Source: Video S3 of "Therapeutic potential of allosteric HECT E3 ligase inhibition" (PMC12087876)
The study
The authors study the human ubiquitin ligase SMURF1, small molecules that act on it, and its targets in BMP signalling, a pathway involved in pulmonary arterial hypertension.

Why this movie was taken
To test BMPR2, a BMP receptor, as a SMURF1 target in E. coli, which lacks the accessory proteins proposed to bridge the two. Bacteria carry a split chloramphenicol acetyltransferase: one half is fused to the target (BMPR2 cytosolic part), the other to ubiquitin. Joining ubiquitin to the target assembles the resistance enzyme, so growth on chloramphenicol is the readout. Time-lapse of two agar plates: left with chloramphenicol (labelled 8 mg/ml), right without. Row labels, top to bottom: Rpn10 (a general ubiquitylation target; ligase version not stated), then BMPR2 with SMURF1 C725A (catalytic cysteine replaced), K381R (a self-ubiquitylation lysine replaced) and WT. The right plate has no row labels; the same order is likely but not stated. A clock in hours is printed; both the first and last usable frames read 0, so the clip may loop. Frame interval and scale are not given.

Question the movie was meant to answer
Does bacterial growth differ between rows and between the two plates, and when?

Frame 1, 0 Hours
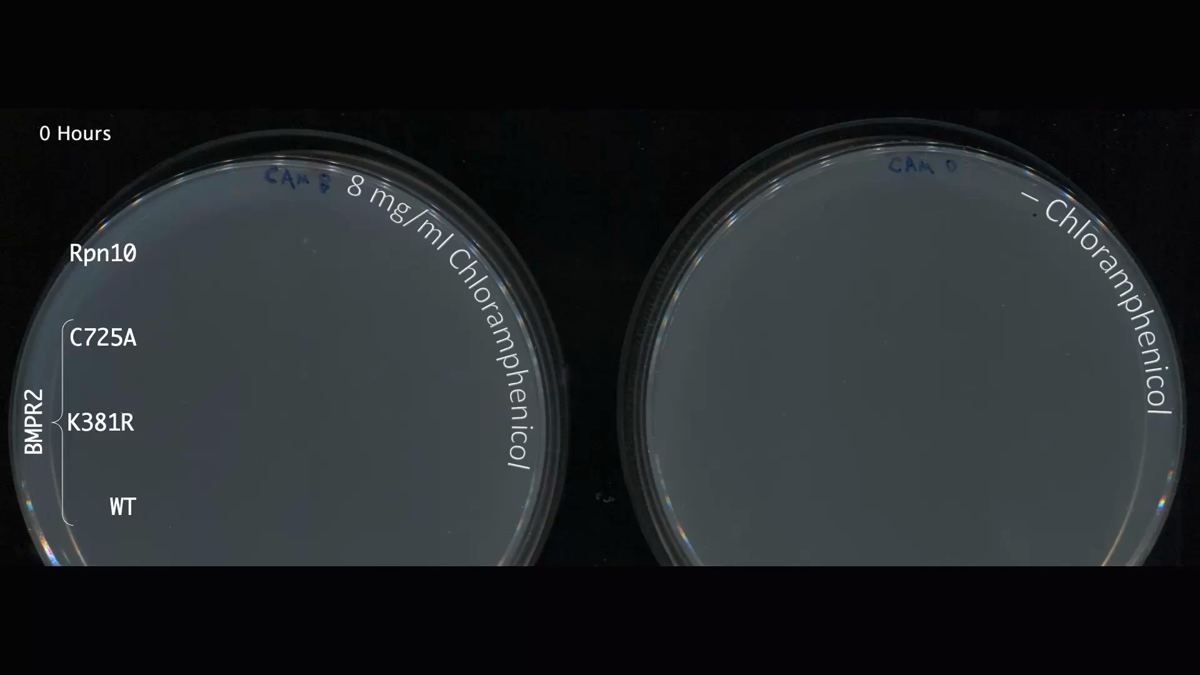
Each E. coli strain here carries a transplanted ubiquitin pathway, which the bacterium naturally lacks, so E1, E2 and ligase must be supplied along with the two reporter fusions. E1 activates ubiquitin and passes it to E2. SMURF1, a HECT ligase, then takes it onto its catalytic cysteine, C725, before handing it to a lysine on the target. If the BMPR2 cytosolic part receives ubiquitin, the two halves of chloramphenicol acetyltransferase come together. The enzyme acetylates the drug, which can then no longer block the ribosome's peptidyl transferase centre, so protein synthesis and division continue.

The drug plate thus asks whether SMURF1 can modify BMPR2 without the proposed accessory proteins. C725A should lack transfer and report background survival, K381R tests whether losing a self-ubiquitylation site changes output, and Rpn10 serves as a reference target. The drug-free plate shows whether the strains are comparably viable and densely seeded.

At 0 hours neither plate has a visible lawn or spot in any row, and the close-up of the drug-free agar shows only isolated specks that form no pattern. Any bacteria already spotted are probably too sparse to scatter detectable light, so this blank state says nothing yet about ligase activity.

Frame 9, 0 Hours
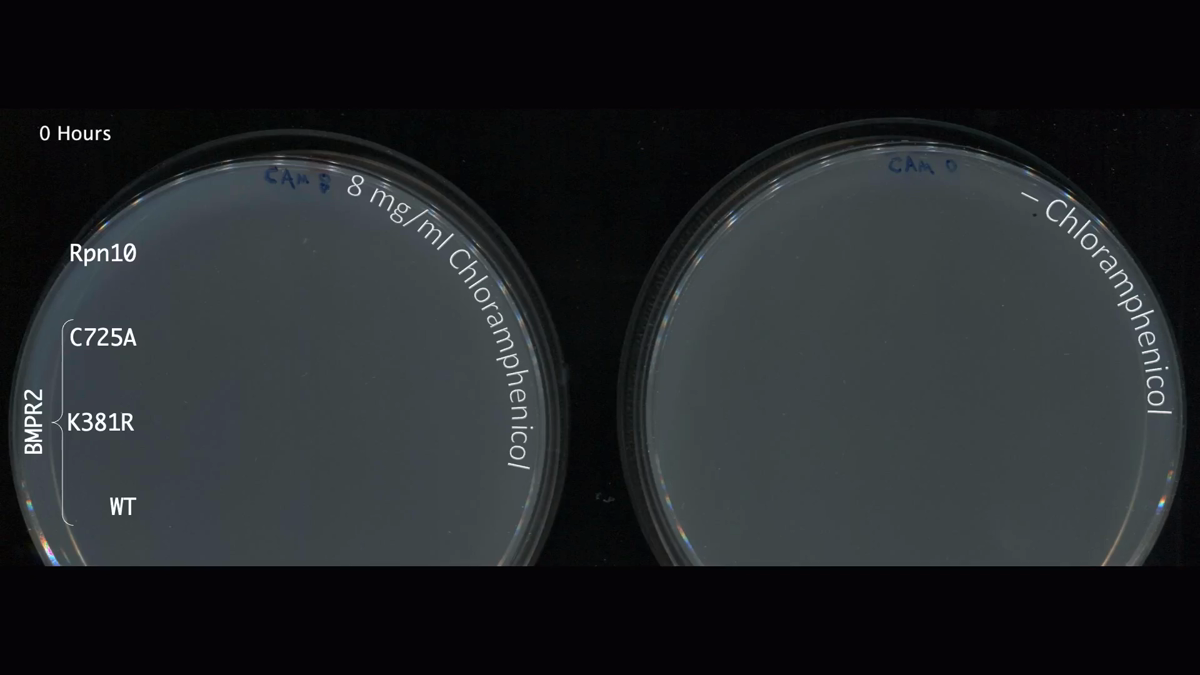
The bacteria cannot be judged to be growing or not over this stretch, because the plates are pictured only once per printed hour and the clock still reads 0. The same blank state is being shown again, so an unchanged view says nothing about division, lag phase, or whether the few specks on the drug-free agar are living colonies.

Because the drug-free plate is just as empty, the blank chloramphenicol plate cannot yet be read as ribosome inhibition or as failed ubiquitin transfer to BMPR2. In general, freshly plated E. coli must adjust to the agar and then double many times before a spot scatters enough light to be seen. A difference in acetyltransferase assembly between WT, K381R and C725A could therefore already exist inside the cells and remain invisible here.

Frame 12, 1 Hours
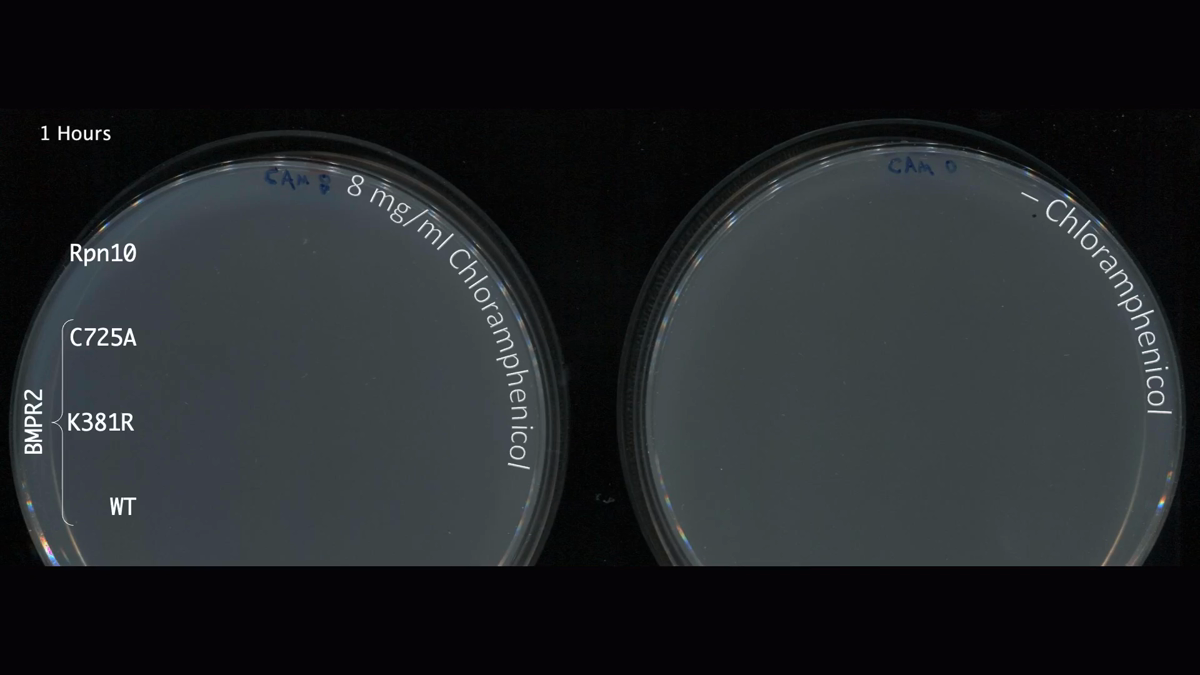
The bacteria still make no visible growth after the first hour: no row on either plate has brightened, and the fixed specks have not enlarged. Even in good conditions, E. coli would manage only two or three doublings in an hour, and cells just moved to agar usually manage fewer. The drug-free strains are therefore probably adjusting or dividing below the level of detection, and SMURF1 activity cannot yet be compared.

On the drug plate the strains may already be diverging unseen. Chloramphenicol generally enters cells and stalls ribosomes within minutes, so a cell probably depends at first on acetyltransferase already assembled before plating. Enough ubiquitin-BMPR2 conjugate would keep translation going and allow more of the pathway to be made. Too little would leave the cell arrested, though not necessarily dead, because the drug is mainly bacteriostatic in E. coli.

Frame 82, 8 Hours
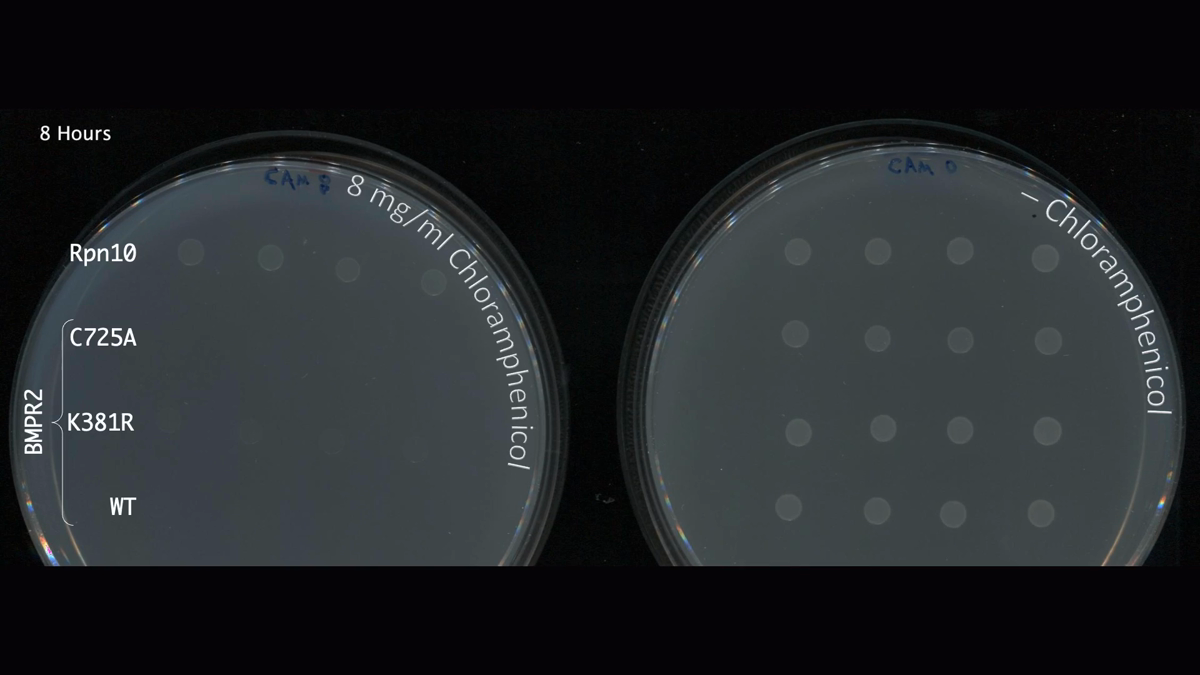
All four drug-free strains have now multiplied into well-defined spots, so they are viable and the BMPR2 strains are not simply failing to grow. The presumed K381R and WT rows become detectable between 4 and 5 hours and the other two just after 5. All keep filling in where the cells were placed, with almost no spreading.

On chloramphenicol, the Rpn10 strain grows first: its spots appear near 6 hours, about an hour behind their drug-free counterparts, and are roughly half as dense as those at 8. Enough acetyltransferase has probably assembled on ubiquitylated Rpn10 to keep ribosomes working, at a modest cost in growth. Rpn10 also supported growth in a related split-reporter selection in E. coli, with its own HECT ligase, Rsp5 (PMC5059453). The selection therefore appears to work here, but this does not show that SMURF1 modifies BMPR2.

Among the BMPR2 rows, K381R cells now leave a faint trace in all four spots, while C725A and WT remain blank. Reduced self-ubiquitylation could leave more active ligase for BMPR2. A head start is a weaker explanation, because the presumed WT row emerged almost as early without drug yet shows nothing here. WT may be delayed rather than inactive.

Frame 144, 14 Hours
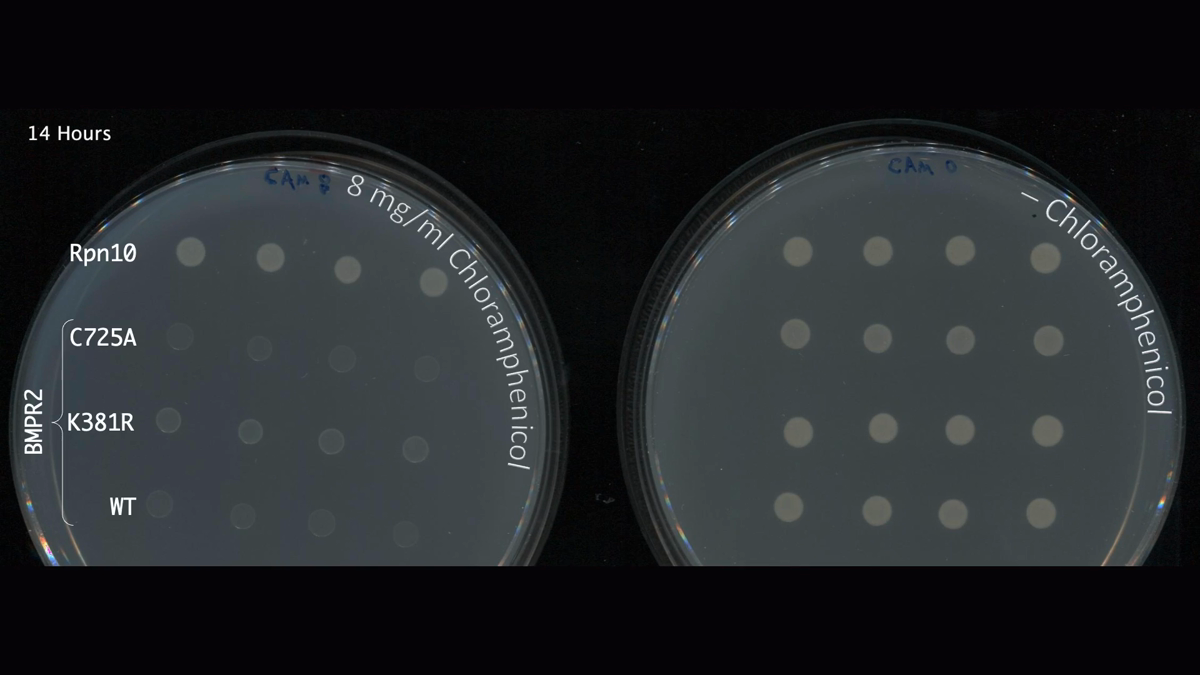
The K381R strain is now the first BMPR2 strain to grow clearly on chloramphenicol, building from its 8-hour trace into spots that are plain by 10 hours and about twice as dense as the other two BMPR2 rows at 14. C725A and WT emerge together only around 11 hours and remain faint and indistinguishable. Rpn10 cells keep piling up and approach their drug-free density, so their ribosomes are probably well protected.

K381R's lead over C725A is about three hours on drug but under one hour in the presumed matching drug-free rows, so a head start alone does not explain it. The comparison with WT is stronger still, since those two rows emerged almost together without drug. This favours SMURF1 ubiquitylating BMPR2 without the proposed bridging proteins. E. coli has no proteasome, so K381R probably does not help by sparing SMURF1 from proteasomal degradation. It may instead relieve inhibition or divert less ubiquitin onto the ligase itself.

C725A's late growth probably reflects ligase-independent background, such as weak reporter-half association or partial drug tolerance. WT activity is not yet distinguishable from that background.

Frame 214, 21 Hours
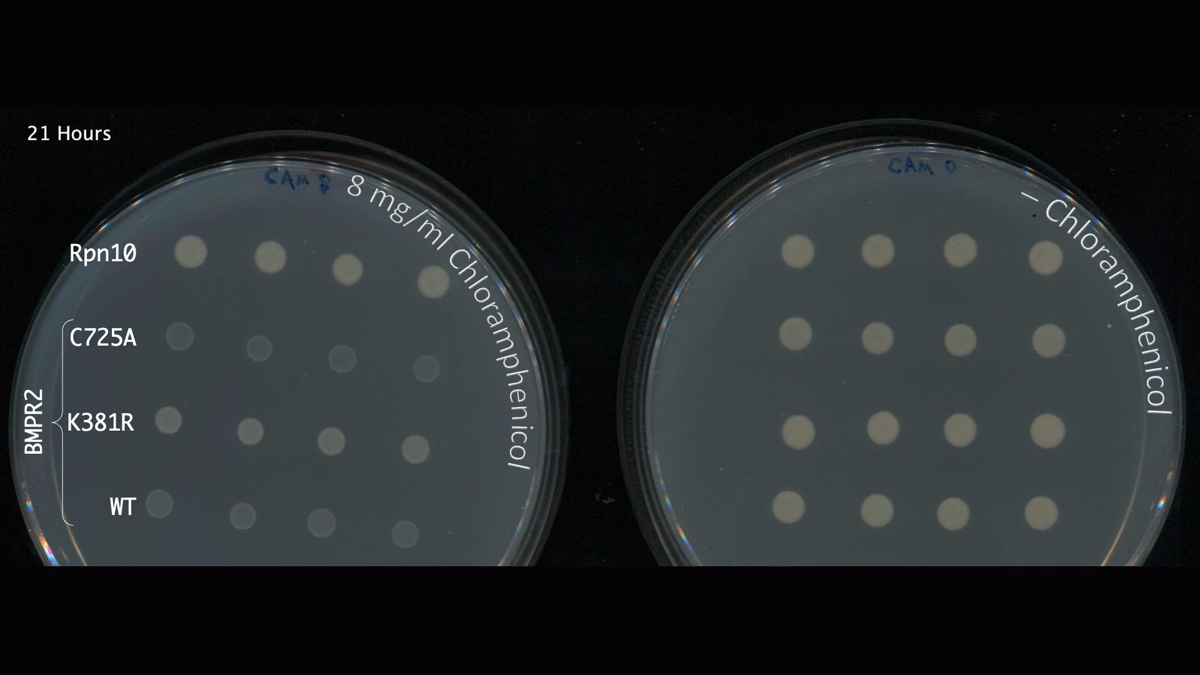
The three BMPR2 strains keep multiplying on chloramphenicol but at different rates. K381R cells roughly triple the density of their spots between 14 and 21 hours, WT cells also triple theirs from a much fainter start, and C725A cells little more than double theirs. Rpn10 cells now match the density of their drug-free counterparts, though their spots are still slightly narrower. Dense spots on both plates are thickening more slowly, probably as nutrients and oxygen run short, so final density increasingly understates how well Rpn10 is protected.

WT separates from C725A at about 19 hours and is now about a third denser, ahead in all four spots. This is the first sign of transfer through the catalytic cysteine, still small. K381R's clear lead over both fits self-ubiquitylation limiting SMURF1 output on BMPR2.

C725A's continuing rise shows that background is not zero. Acetyltransferase from resistant neighbours could also lower drug in the shared agar, yet C725A, lying between Rpn10 and K381R, remains weakest, so such rescue does not explain the ranking. K381R's lag behind Rpn10 may reflect target, ligase or fusion differences rather than SMURF1 activity alone.

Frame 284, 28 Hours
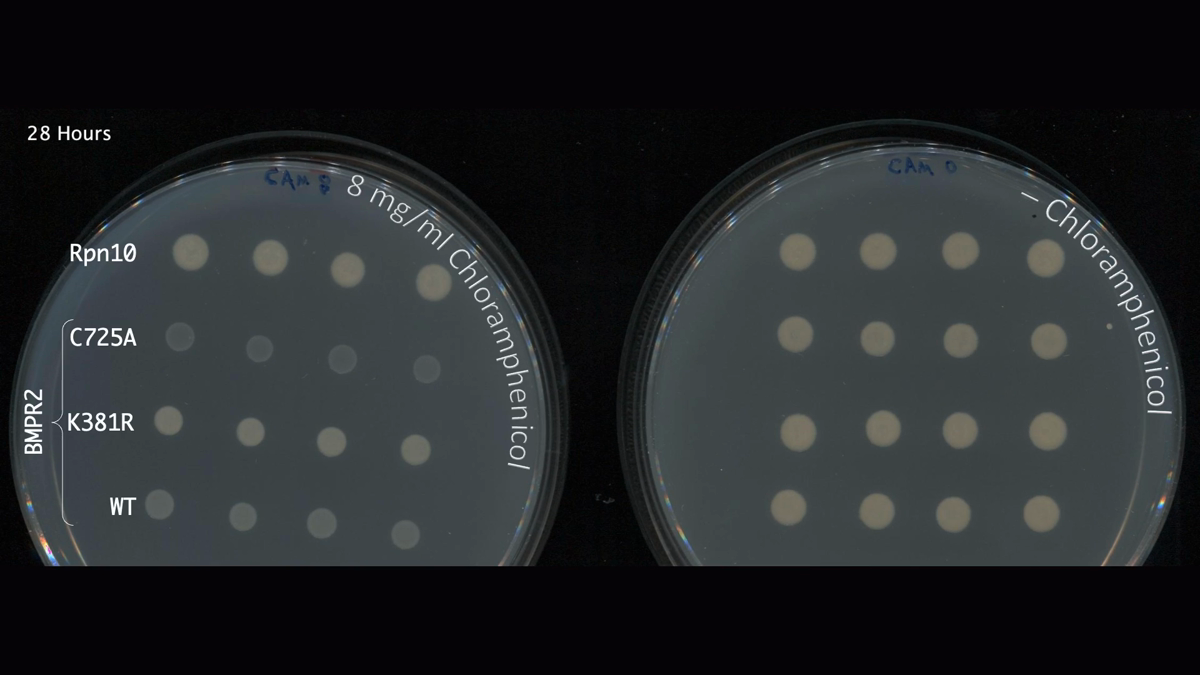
Growth on chloramphenicol is now separating the BMPR2 strains by what their SMURF1 can do. WT cells gain as much density over these seven hours as K381R cells, while C725A cells gain only about a quarter as much. WT is therefore now nearly twice as dense as C725A in every spot. This strengthens the case that catalytic SMURF1 passes ubiquitin to BMPR2 without the proposed bridging proteins. K381R still gives more output than WT, having reached each density hours earlier. Unequal ligase or reporter levels could also contribute, and the movie does not measure them.

C725A's near-plateau suggests that its background acetyltransferase supports only very slow growth. Nutrient competition from the dense rows on both sides could hold it back too, whereas WT has a visible dense neighbour on only one side.

Rpn10 and the drug-free strains thicken little but widen by about a tenth in diameter, probably as cells at the spot margins reach fresh agar while crowded interiors slow. A lone speck near the drug-free rim also enlarges, probably a stray-cell or contaminant colony.

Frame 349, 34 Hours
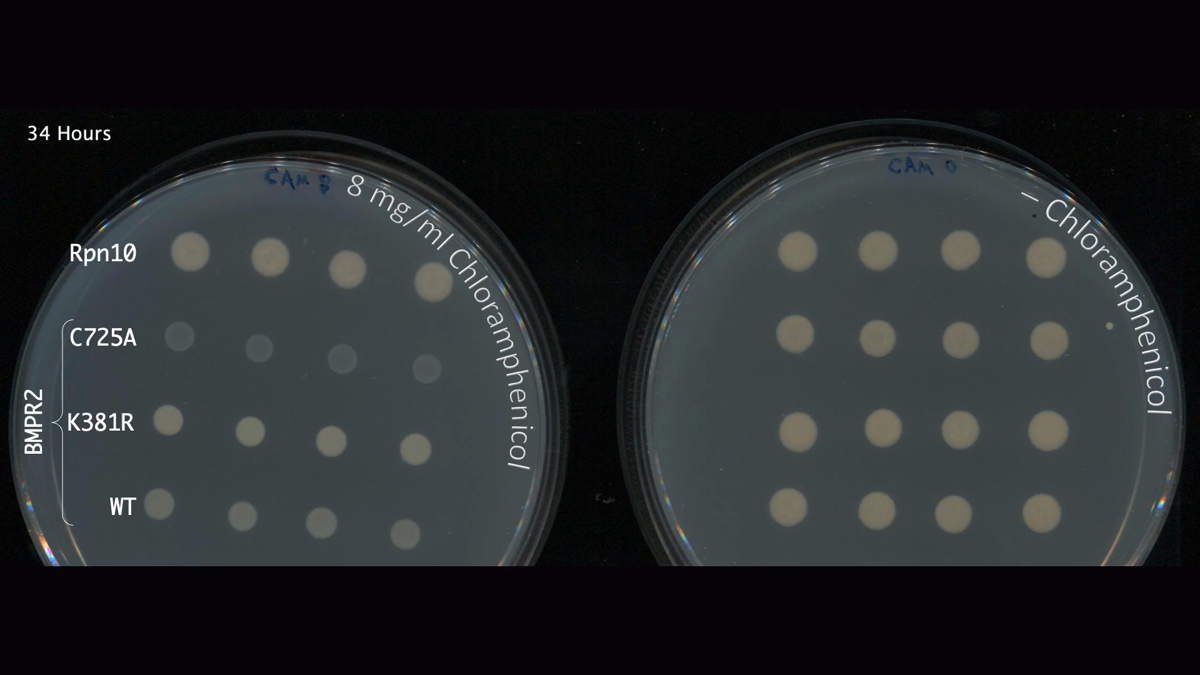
WT cells are now the ones thickening fastest on chloramphenicol: their spots gain about a quarter in density between 28 and 34 hours, against about a tenth for K381R and less for C725A. WT's lead over C725A keeps growing, to more than twofold, as expected if the catalytic cysteine passes ubiquitin to BMPR2 at a modest rate whose protection accumulates. K381R interiors have become about as dense as those of Rpn10, so interior density no longer ranks these two, although K381R spots are clearly narrower.

C725A's very slow rise also says something about the selection. Had neighbouring strains acetylated most of the chloramphenicol, or the drug decayed, these cells should have begun catching up, unless nutrients were already limiting. Their spots show no spreading dense patches of the kind resistant mutants would form, so the faint growth probably reflects weak protection or tolerance shared across the population.

Rpn10 and drug-free cells add little density but continue to widen. Most interior cells are probably near stationary phase, with division continuing at the margins, so the earlier timing of growth separates Rpn10 and K381R better than these late densities.

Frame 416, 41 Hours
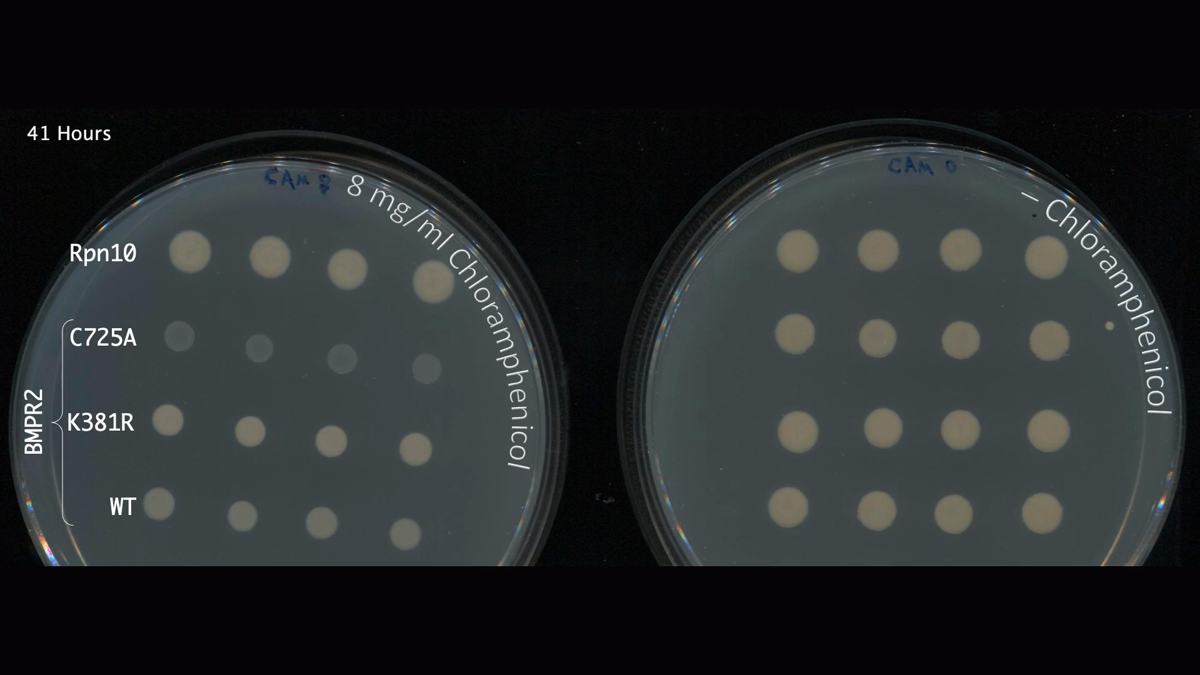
WT cells continue to gain on chloramphenicol rather than level off: their spots thicken by about a sixth between 34 and 41 hours. K381R interiors thicken by less than a tenth and C725A spots only marginally. WT is now well over twice as dense as C725A and closing on K381R, which strengthens the case that SMURF1's catalytic cysteine passes ubiquitin to BMPR2.

Margins tell a similar story. Rpn10 spots widen most, slightly faster than the drug-free spots, which also still spread. K381R and WT spots widen about half as fast as Rpn10, and C725A spots least. Cells at a margin must divide on fresh, drug-containing agar, so margin advance probably reflects how much acetyltransferase each cell carries. Crowding inside a spot may lower the local drug and help interior growth.

Continued growth of Rpn10 and K381R on either side of C725A means that nutrients remain available nearby. This weakens starvation as the reason for C725A's near-stall and favours continued ribosome inhibition. In the drug-free spots, interiors hold steady while margins advance, as expected if most interior cells are near stationary phase.

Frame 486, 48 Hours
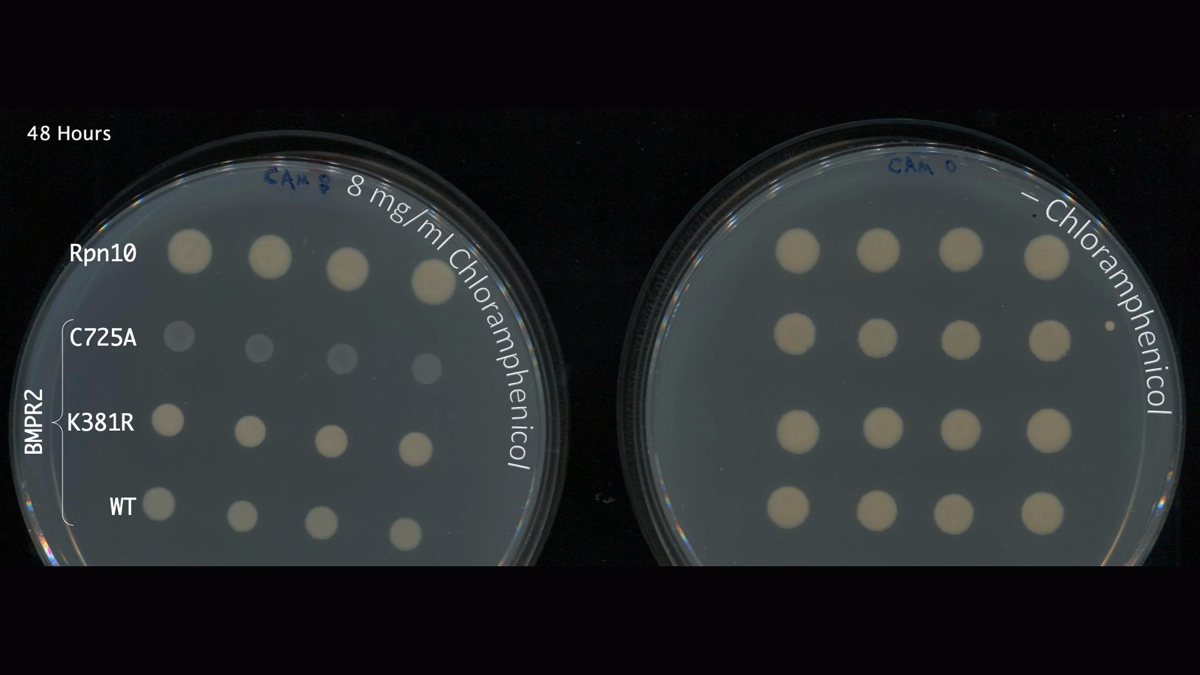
Growth is slowing by 48 hours but has not stopped. WT cells on chloramphenicol still thicken, by just under a tenth since 41 hours, while K381R interiors gain barely at all and C725A spots change only marginally. Rpn10 and drug-free interiors hold steady, but their spots widen by a few percent, so marginal cells still divide around a mostly stationary interior.

In overall growth the order is Rpn10, K381R, WT and C725A, but the gaps have shifted. K381R interiors are at least as dense as Rpn10's and differ mainly in width. WT has reached about four-fifths of K381R's density, while C725A is well under half of WT. The presumed C725A row is slightly smaller and thinner than the Rpn10 row without drug, so a small fitness cost is possible, but it is far too small to explain the gap on drug. Onset, rate and density together support SMURF1 modifying BMPR2 without the proposed bridging proteins, early for K381R and later but clearly for WT.

The printed 8 mg/ml is probably meant as 8 µg/ml, since milligram levels exceed the drug's solubility in water. That dose lies near the usual inhibitory threshold for E. coli, which could explain C725A's faint growth without ubiquitin transfer.

